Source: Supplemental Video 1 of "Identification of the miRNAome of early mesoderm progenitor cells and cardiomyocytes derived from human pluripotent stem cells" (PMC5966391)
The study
The authors differentiate human embryonic stem cells towards mesoderm progenitors and cardiomyocytes, and sequence the small RNAs of each population.

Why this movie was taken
It appears to document the cardiac cultures used in the study; the text does not describe it, so the exact day and treatment are unsure. The line is H9-hTnnTZ-pGZ-D2, which carries GFP and Zeocin resistance under the cardiac troponin T promoter, so green reports activity of that promoter; it is not a calcium or voltage sensor. Embryoid bodies were treated with BMP-4, bFGF and Activin A, plated on gelatin at day 4 with the Wnt inhibitor IWR-1, selected with Zeocin from day 11 and analysed at day 21. The file is a screen recording (watermark at lower left). It opens in transmitted light and ends in green fluorescence, apparently of the same field. No clock, frame interval or scale bar is given.

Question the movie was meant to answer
What do the differentiated cells look like and do in live culture, and where is the troponin T reporter expressed?

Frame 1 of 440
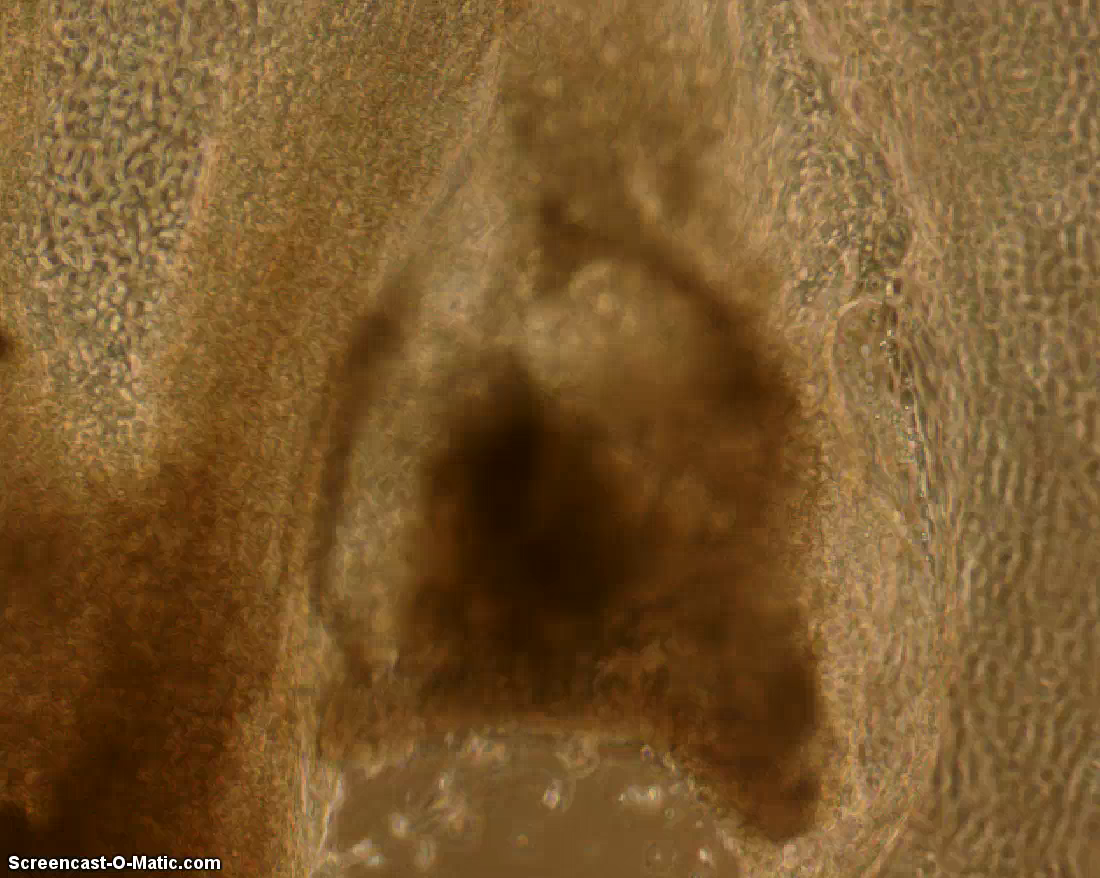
This culture is a plated embryoid body derived from human embryonic stem cells and steered through mesoderm toward heart muscle. BMP-4, bFGF and Activin A push cells into mesoderm, and IWR-1 then blocks Wnt signalling, which in other such cultures favours cardiac over alternative mesodermal fates. The resulting cardiomyocytes assemble sarcomeres, in which troponin T anchors the calcium switch to the thin filament. Typically they beat unprompted: membrane pacemaking triggers calcium release, calcium binds troponin C, and gap junctions spread the excitation so that neighbours shorten together. The movie can test whether this tissue moves as a coupled unit and where the troponin T promoter is active.

At the start, the cells have built a thick, multilayered mass, so dense in its core that it blocks most of the light. Thinner, translucent walls arch around it and may enclose a cavity. Flatter cells have spread around it as a closely packed sheet, with elongated, aligned cells bordering the mass, perhaps stromal cells that tether it. Below the mass lies a nearly bare patch with a few rounded, possibly dying cells, which could reflect Zeocin killing or simple retraction. A single frame cannot show beating, and transmitted light cannot identify which cells are cardiomyocytes.

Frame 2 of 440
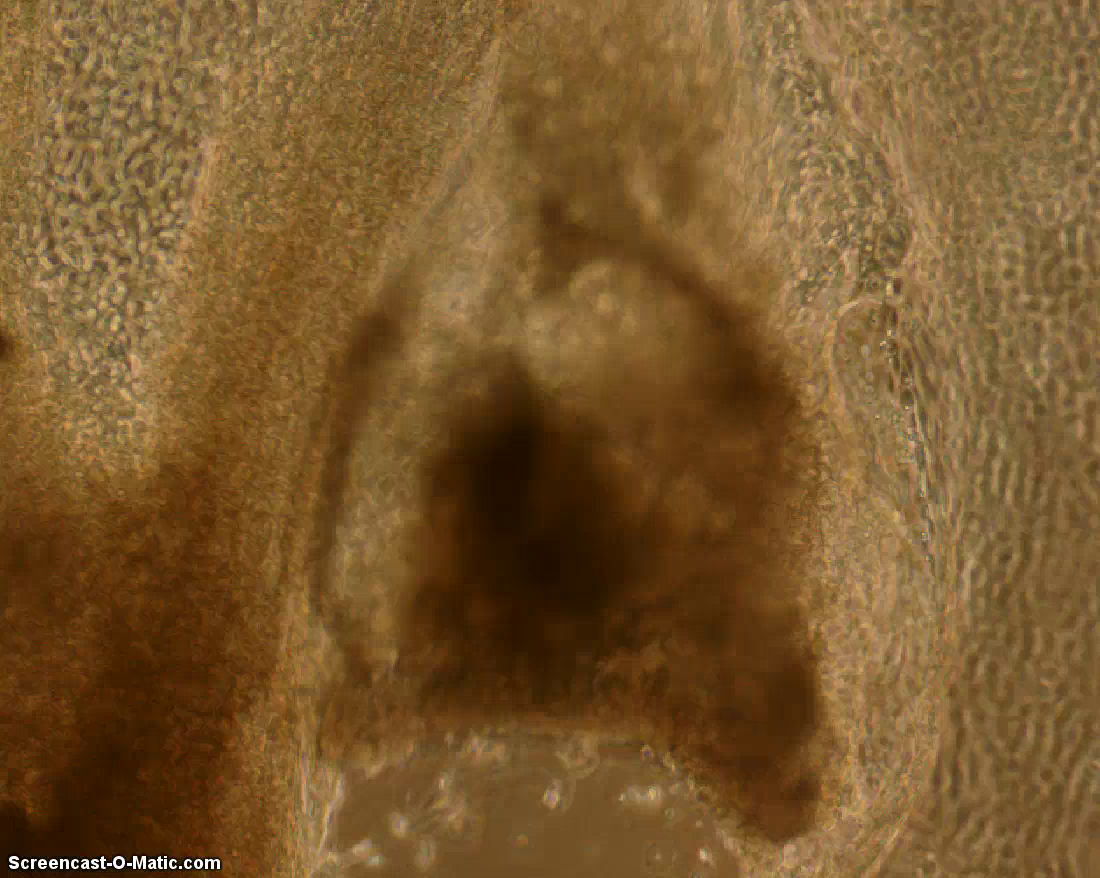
The tissue holds its shape across this single step: the dense core, the thin walls arching around it and the bordering elongated cells all keep the same outlines and spacing, with no shortening or shear. If cardiomyocytes are present, this stillness cannot say which phase of a beat they are in. They could be in diastole, with calcium pumped back into the sarcoplasmic reticulum and troponin keeping myosin off the thin filaments, or held near the peak of a contraction, when the outline also changes little.

One still pair also cannot separate either phase from tissue that does not contract, and the two pictures are so nearly identical that the screen recording may simply have repeated one. The pair does provide a starting outline, not yet a resting one, against which any later pull on the walls or neighbouring sheet can be judged.

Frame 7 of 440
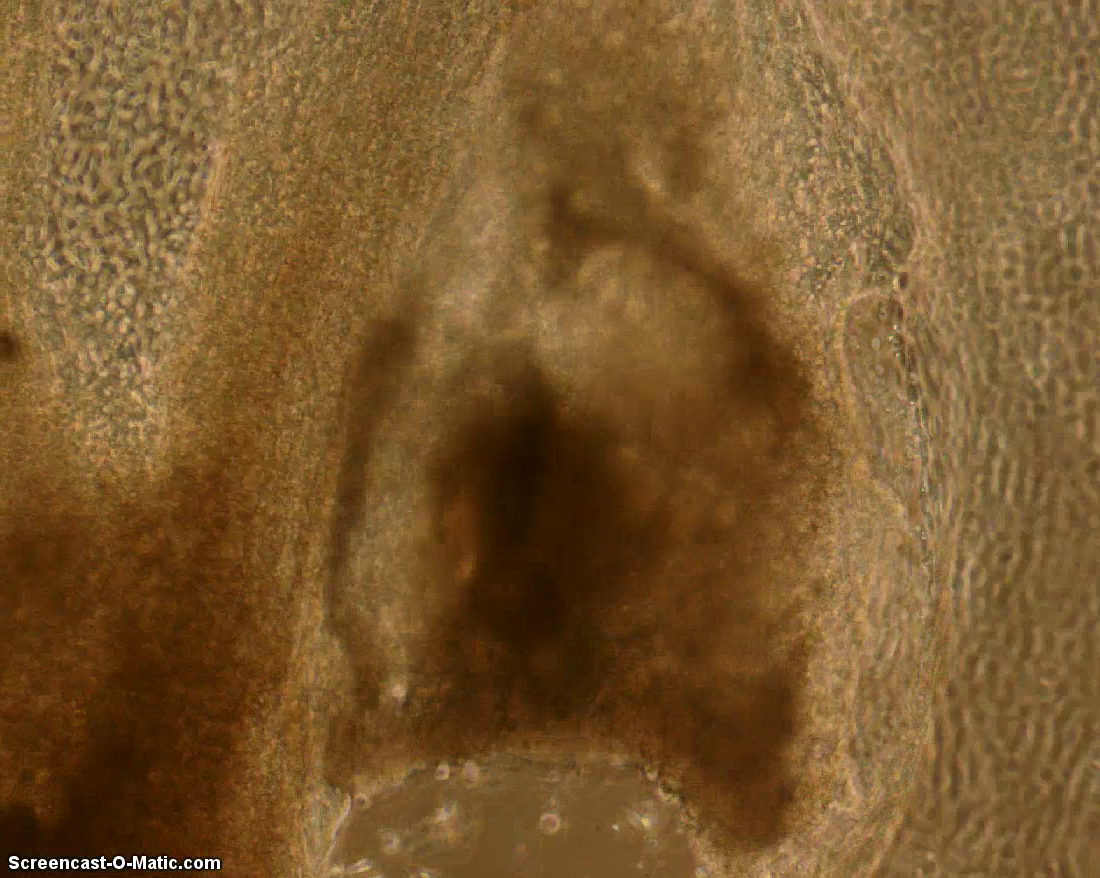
The embryoid body deforms as a mechanically linked unit, most likely because coupled cardiomyocytes are in one phase of a beat. The thin wall on one flank and the dense lobe opposite it move toward each other, narrowing the lower mass, while its border with the bare patch and the dense core shift away from the arch. The sheet on the far flank stays fixed, which rules out stage drift. Most of the change falls between frames 4 and 5, far too quickly for migration or growth.

The neighbouring dense tissue behaves differently. At frames 5–6 it has swung toward the embryoid body by more than anything else in that region, pushing the bordering cells and flanking wall slightly inward, and by frame 7 it has largely swung back while the embryoid body hardly changes. That separate timing suggests contractile cells of its own, in or beyond that tissue, rather than passive transport.

Rounded cells in the bare patch shift with the mass, so they may sit on a thin film tethered to it. This step could be shortening or elastic recoil of the embryoid body; a return stroke will settle which.

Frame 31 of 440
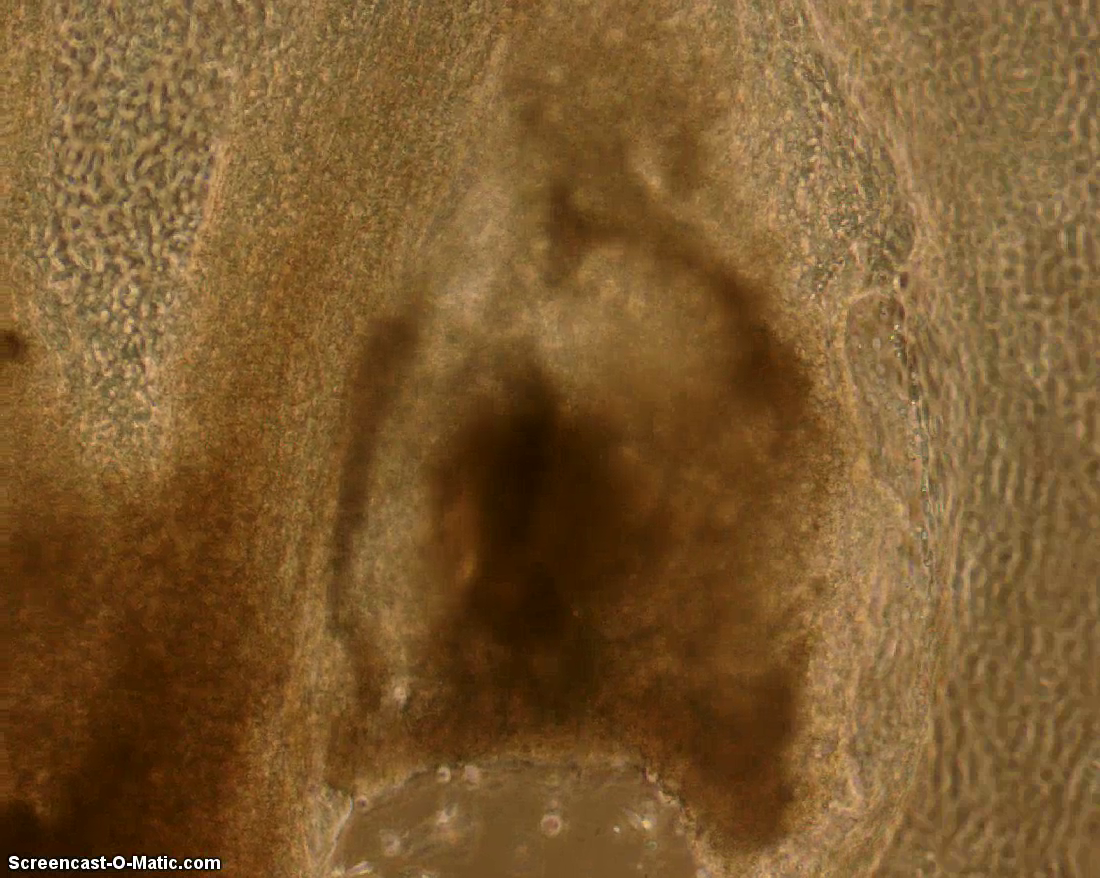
The embryoid body is most likely resting between beats. After its rapid deformation it keeps nearly the same outline through almost all of this interval: the arch, dense core and lower lobe stay in register in every frame, with no return stroke. Cardiac shortening is usually brief, because calcium is soon pumped back into the sarcoplasmic reticulum and extruded, so a hold of more than 20 frames favours the earlier movement being elastic recoil into diastole rather than active shortening.

The neighbouring dense tissue is not equally quiet. Around frames 20–23 it shifts very slightly away from the embryoid body and returns. At frame 31 it and the bordering cells have begun to move toward the flanking wall, already about a third of the way through the swing seen at frames 5–6, while the sheet on the far flank stays put. The movement is in the same direction as that swing and about 26 frames after it, so contractile cells in or beyond that tissue may be starting a second twitch. A rhythm is still unproven.

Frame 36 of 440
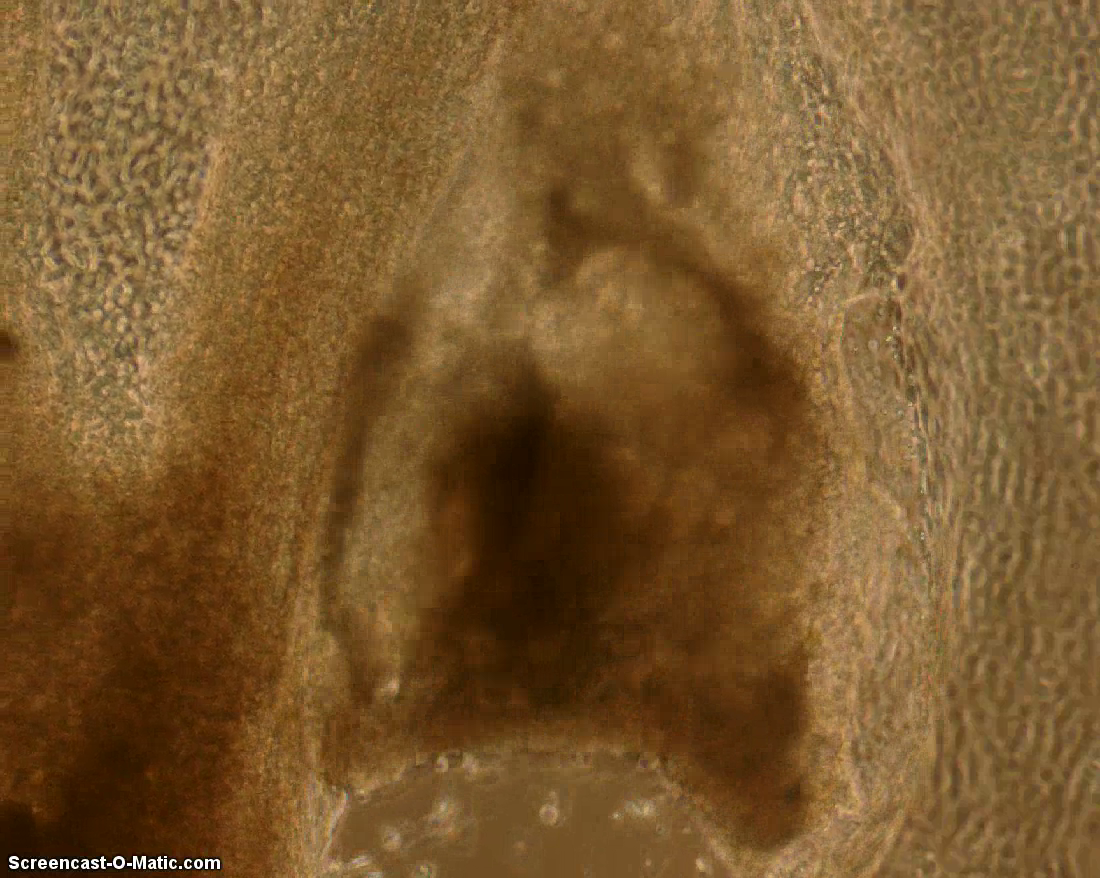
Two twitches follow each other here. The neighbouring dense tissue completes its swing toward the embryoid body by frame 32, as it did at frames 5–6, so contractile cells in or beyond it have probably fired twice, 27 frames apart. Then, between frames 32 and 33, the embryoid body shortens and broadens: its edge at the bare patch rises toward the arch, the arch and neck dip, and the flanking wall and opposite lobe spread apart. Rapid calcium release probably recruits cross-bridges across much of the tissue. The return is slower and still incomplete at frame 36, as expected if calcium reuptake and cross-bridge detachment let stretched walls and matrix recoil.

Frame 7's inward movement of the embryoid body repeats this return, so it was relaxation and the opening outline was partly contracted. The swing at frame 31 runs opposite to this stroke and peaks before it, so it was a separate event rather than its onset, although one could have triggered the other.

The neighbouring tissue is then dragged away from the arch as the embryoid body shortens. The far sheet barely moves.

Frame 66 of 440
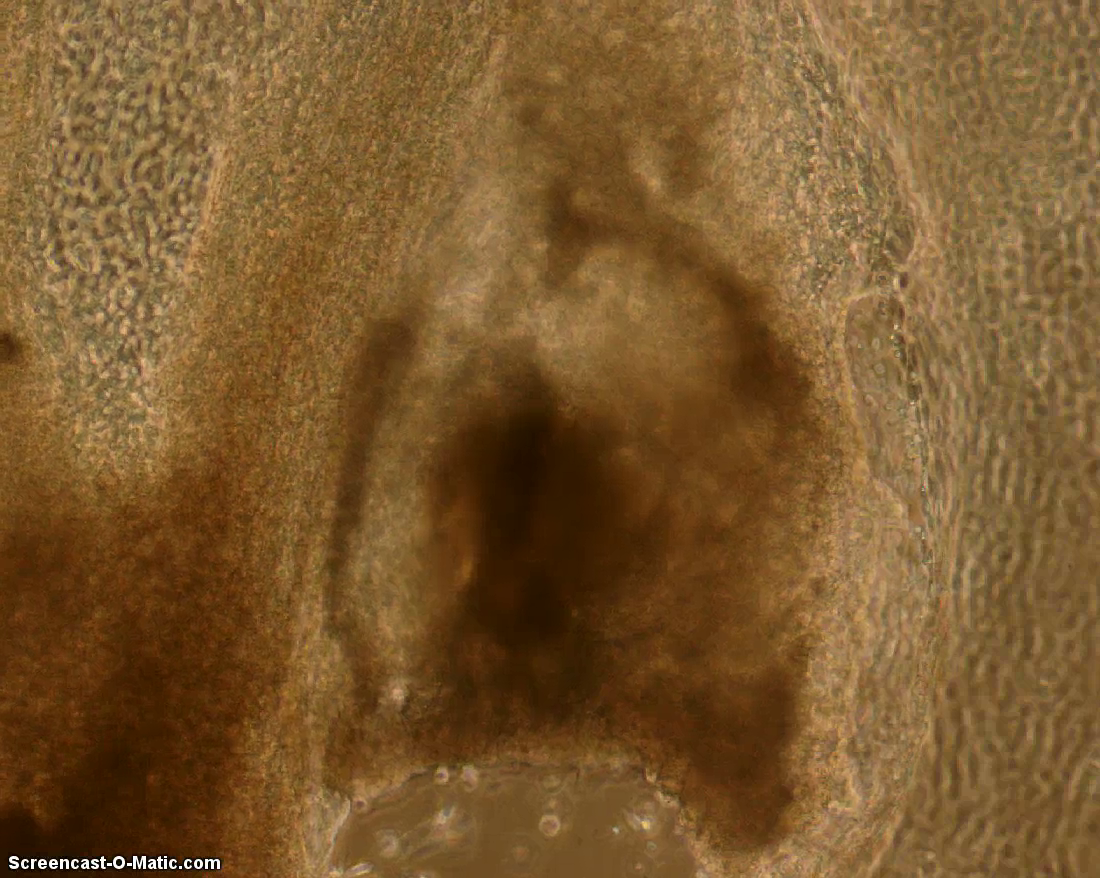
The embryoid body finishes relaxing and then rests in diastole without another beat of its own. By frame 41 its border with the bare patch has dropped back away from the arch, and the flanking wall and opposite lobe have moved inward. Cytosolic calcium is probably low by now, so troponin and tropomyosin block most cross-bridges while stretched walls and matrix set the resting shape. A return to a stable outline fits a reversible twitch better than contracture or detachment.

That rest is interrupted mechanically from the side. At frames 59–61 the neighbouring dense tissue swings toward the embryoid body a third time, 27–28 frames after the last, and falls back by frame 64. The movement is largest in that tissue, weaker in the bordering cells and flanking wall, and almost gone at the opposite edge, so its source lies in or beyond the neighbouring tissue. The rapid rise and slower decay resemble heart muscle.

This third swing came without an embryoid-body stroke beside it, so it does not simply trigger the main beat. The main rest is already about as long as the one before frame 33; a regular pacemaker should fire within a few frames.

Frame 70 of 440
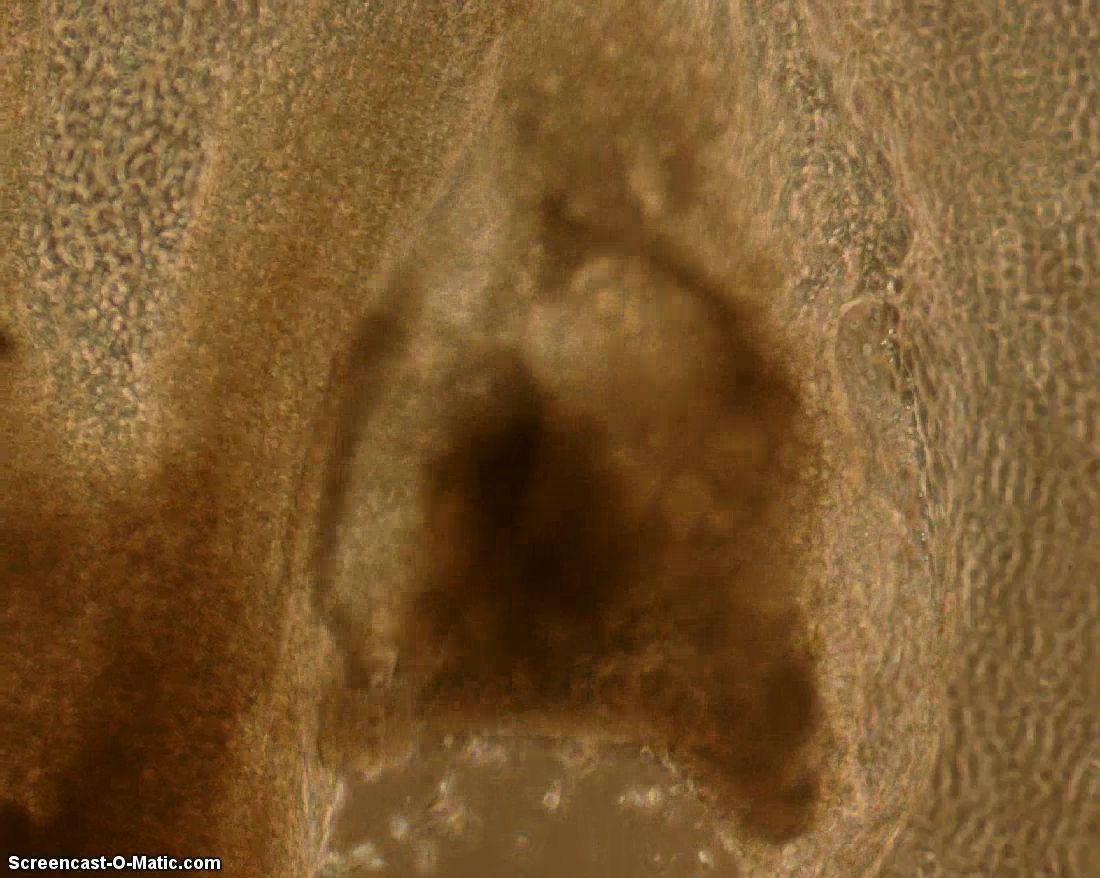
The embryoid body fires a second beat about 34 frames after the first, matching the pause expected of a regular pacemaker. Shortening takes only one or two frames: by frame 68 the border with the bare patch has risen toward the arch, while the flanking wall and opposite lobe have spread apart. The wall and lobe then begin to return but have not reached their diastolic positions by frame 70, again showing fast contraction and slower relaxation.

The repeated pattern suggests that excitation, probably spread through gap junctions, recruits much the same muscle each time, with the tissue's attachments steering the force. Neighbouring dense tissue and its adjoining sheet shift away from the arch again, the opposite direction to their own swing at frames 59–61, so here they are probably pulled along. That swing led this beat by about seven frames but led the first by only one, so the two movements are not locked together and probably have separate pacemakers. The distant opposite sheet hardly moves.

The relaxation seen by frame 7 would fit a beat near the movie's opening, but only one full interval is measured, so regularity remains provisional.

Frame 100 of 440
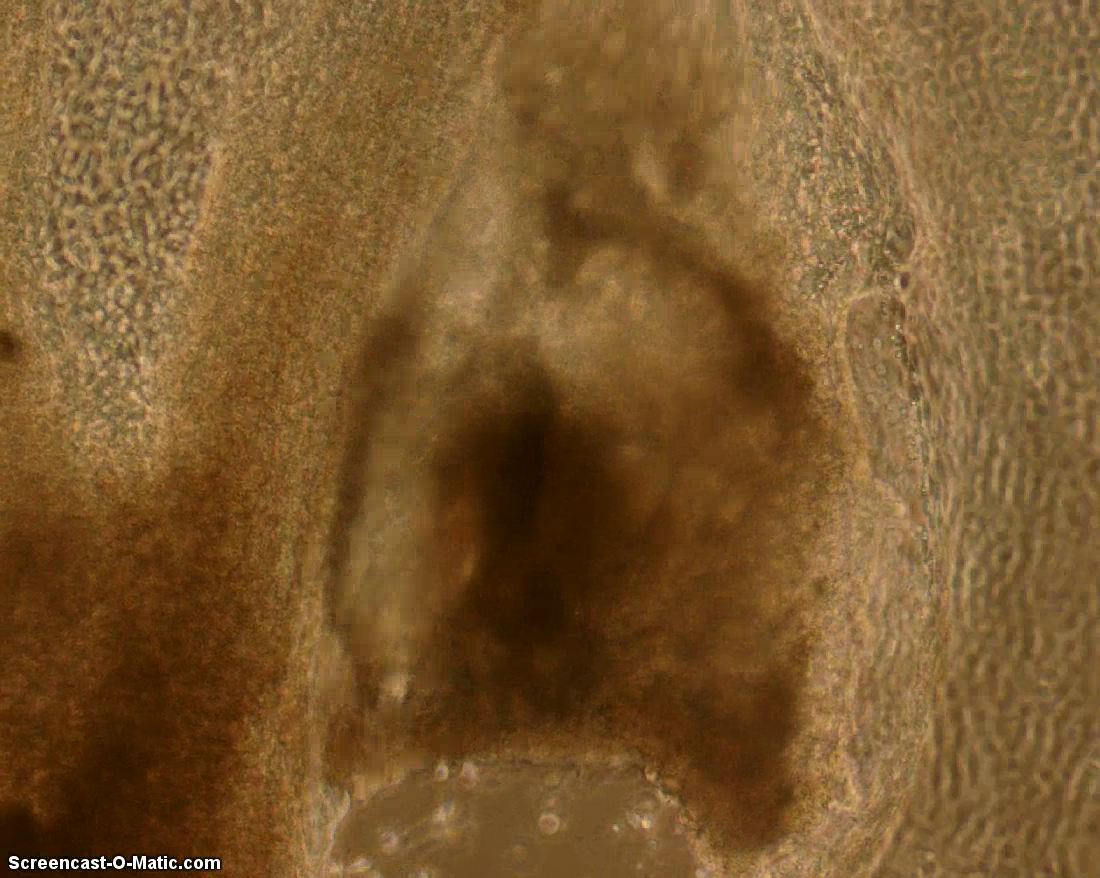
The embryoid body completes its second relaxation and settles into another long diastole. By frame 75 its border with the bare patch has sunk away from the arch, the flanking wall and opposite lobe have moved inward, and a paler seam has reappeared beside the dense core. The core may therefore deform or tilt with each beat rather than simply being carried sideways.

During this rest the neighbouring dense tissue fires its own swing again: by frame 88 it has moved sharply toward the embryoid body, carrying the bordering cells and flanking wall with it, and it falls back by about frame 92. Four swings now lie 27–29 frames apart, a shorter cycle than the 34-frame main beat. This one comes about 20 frames after the main beat and 13 before the next is due, so a second pacemaker is probably running without electrical coupling to the first; force passes between the masses, excitation apparently does not.

At frame 100 the core, flanking wall and border have begun to shift very slightly, probably the first motion of a third beat. A 34-frame cycle predicts a stroke around frames 101–102, so the next few frames should test regularity.

